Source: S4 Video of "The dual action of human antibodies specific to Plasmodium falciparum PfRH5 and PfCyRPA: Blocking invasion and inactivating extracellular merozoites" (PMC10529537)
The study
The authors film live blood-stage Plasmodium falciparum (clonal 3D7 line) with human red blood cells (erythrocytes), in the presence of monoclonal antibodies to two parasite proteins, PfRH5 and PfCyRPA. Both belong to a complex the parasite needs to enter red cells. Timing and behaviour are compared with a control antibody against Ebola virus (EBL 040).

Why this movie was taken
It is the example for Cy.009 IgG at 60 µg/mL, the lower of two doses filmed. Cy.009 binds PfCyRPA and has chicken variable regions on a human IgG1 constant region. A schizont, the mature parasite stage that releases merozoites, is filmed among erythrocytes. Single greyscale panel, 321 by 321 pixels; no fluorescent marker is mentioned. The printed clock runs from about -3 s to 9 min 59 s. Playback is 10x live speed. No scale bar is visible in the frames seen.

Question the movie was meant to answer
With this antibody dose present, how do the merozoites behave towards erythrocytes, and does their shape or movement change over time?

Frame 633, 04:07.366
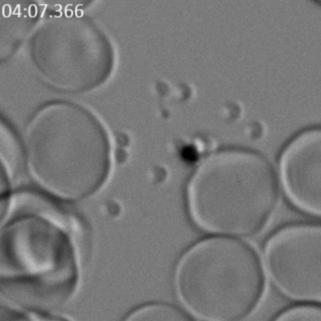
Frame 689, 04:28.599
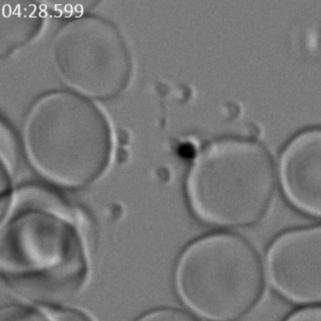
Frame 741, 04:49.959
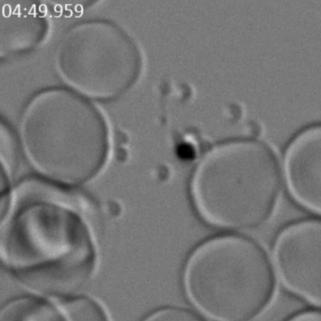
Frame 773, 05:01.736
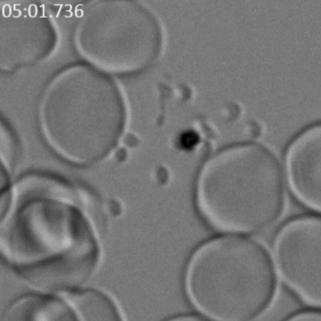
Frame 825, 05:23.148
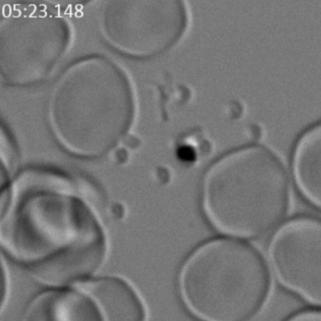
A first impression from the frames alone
Uninvaded merozoites become branched and looped cells while neighbours stay compact. Seen: one merozoite grows a process (about 3:50), forks (5:12-5:34) and becomes an open loop (7:25). The upper pair member is a loop by about 7:11, and another merozoite grows a looped lobe from about 9:35. None is inside an erythrocyte, and several neighbours stay compact for ten minutes. Known: invaded merozoites normally become amoeboid, ring-like cells within minutes. Inference: the differentiation programme starts without a host, perhaps released by antibody binding to PfCyRPA. The asynchrony suggests a per-cell threshold rather than a bath-wide toxic effect. Degeneration is not excluded.

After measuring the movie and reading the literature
Antibody makes stranded malaria parasites change shape early
With this antibody present, about 4 of 11 malaria parasites left outside red cells grew arms and loops as if they had entered one, while others stayed round; the source paper already reports, names and counts this.

After leaving its host cell, a malaria merozoite normally stays small and round until it enters a red cell, then becomes a flat, branched ring-stage cell. The first reader saw merozoites outside red cells doing something similar. That is really there. In my unblinded count, 3 of 8 separate merozoites become branched or looped, and a fourth branched cell beside the residual body makes about 4 of 11. Three can be followed as compact to the end.

The best-measured cell turns from about 3:06 and puts out a bud at 3:52. The bud moves off on a thin neck for about 28 seconds, stops, and the body forks at about 5:14-5:27. No red cell is near when it begins. The upper pair member is an open loop by about 7:07, and the right-hand cell gains a looped lobe from about 9:31, after a red cell had touched it.

All three other test-antibody movies show the change: clearly with R5.004 (4 of 4 separable cells) and also with higher-dose Cy.009 and R5.008, where I could not count. In the Ebola-antibody control, 0 of 11 changed. Cy.007 was not a clean negative by my own count: two cells were clearly compact, about four irregular or unscorable. Single movies do not prove an antibody effect; the paper's counts over many events carry that claim.

The source paper reports all of this. This movie's caption says free merozoites begin to become "pseudo-rings" about four minutes after egress. At this dose 41% form pseudopods and 24% become fully amoeboid, against about 11% and 3% in controls. The text singles this dose out as intermediate, which covers the mixed neighbours. Pseudo-rings made with R5.004 keep GFP, arguing against lysis; this was not shown for Cy.009.

The main inference, that differentiation begins without a host, is the authors' conclusion. What is seen is shape. Ring-stage identity has no reported marker in the passages read, and the cause is untested. Binding PfCyRPA is not enough, because Cy.003 and Cy.007 bind it too. Three timed onsets cannot show a per-cell threshold. The first bud also came earlier than the roughly 400 seconds implied for invaded control parasites in Fig 1A, so timing agrees only loosely.

A later paper describes rapid amoeboid change inside red cells, driven by factors already in the merozoite, which fits a programme ready to run early. Verdict: a true observation, already the source paper's headline finding.

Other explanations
(a) Lysis or degeneration, about 10%. For: thin, low-contrast late outlines; no viability marker with Cy.009. Against: a process that extends over 28 s and persists for minutes (1 cell measured); GFP kept with R5.004.
(b) Spontaneous change, about 7% as the whole explanation. For: it occurs in about 3-11% of control merozoites, and 4 of 11 against 0 of 11 is weak on its own. Against: Fig 4A-C over many egress events.
(c) Pulling or contact by erythrocytes, about 3% as the whole cause. For: the right-hand cell was touched before it changed. Against: no erythrocyte is near when the upper process starts; the authors say contact is not required.
(d) Focus or overlap artefact: excluded for the upper process, since neighbours in the same field stay sharp and compact; overlap does spoil readings from about 6:30 to 8:10.
(e) Per-cell threshold as the cause of the asynchrony: not tested. Three timed onsets cannot separate a threshold from random timing, different maturity or spontaneous change, and asynchrony does not rule out a bath-wide effect.

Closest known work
PMC10529537 (opened): the same movie and finding, counted with controls and an intactness test. Left as new: nothing established; only the untested per-cell threshold idea.
PMC12116788 (passages opened): P. falciparum becomes amoeboid soon after entry, using factors already in the merozoite, including PV6; same kind of shape change, but inside erythrocytes and without antibody.
PMC6602525, PMC6594224, PMC5349848 (search abstracts only): antibodies to PfRH5 or PfCyRPA blocking invasion; extracellular change not mentioned in the openings seen.

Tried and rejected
Window-based area and solidity: dominated by passing erythrocytes and window borders (the upper-left window exceeds 400 px at frames 1081-1201), so it is not used as evidence of change or stability. The row profile replaced it for one cell. An end-frame count was added; it worked for the main movie and EBL 040, but not for Cy.007, where many cells touch erythrocytes, nor for the R5.004 cluster. Searches for earlier reports of extracellular ring-like change found nothing closer.

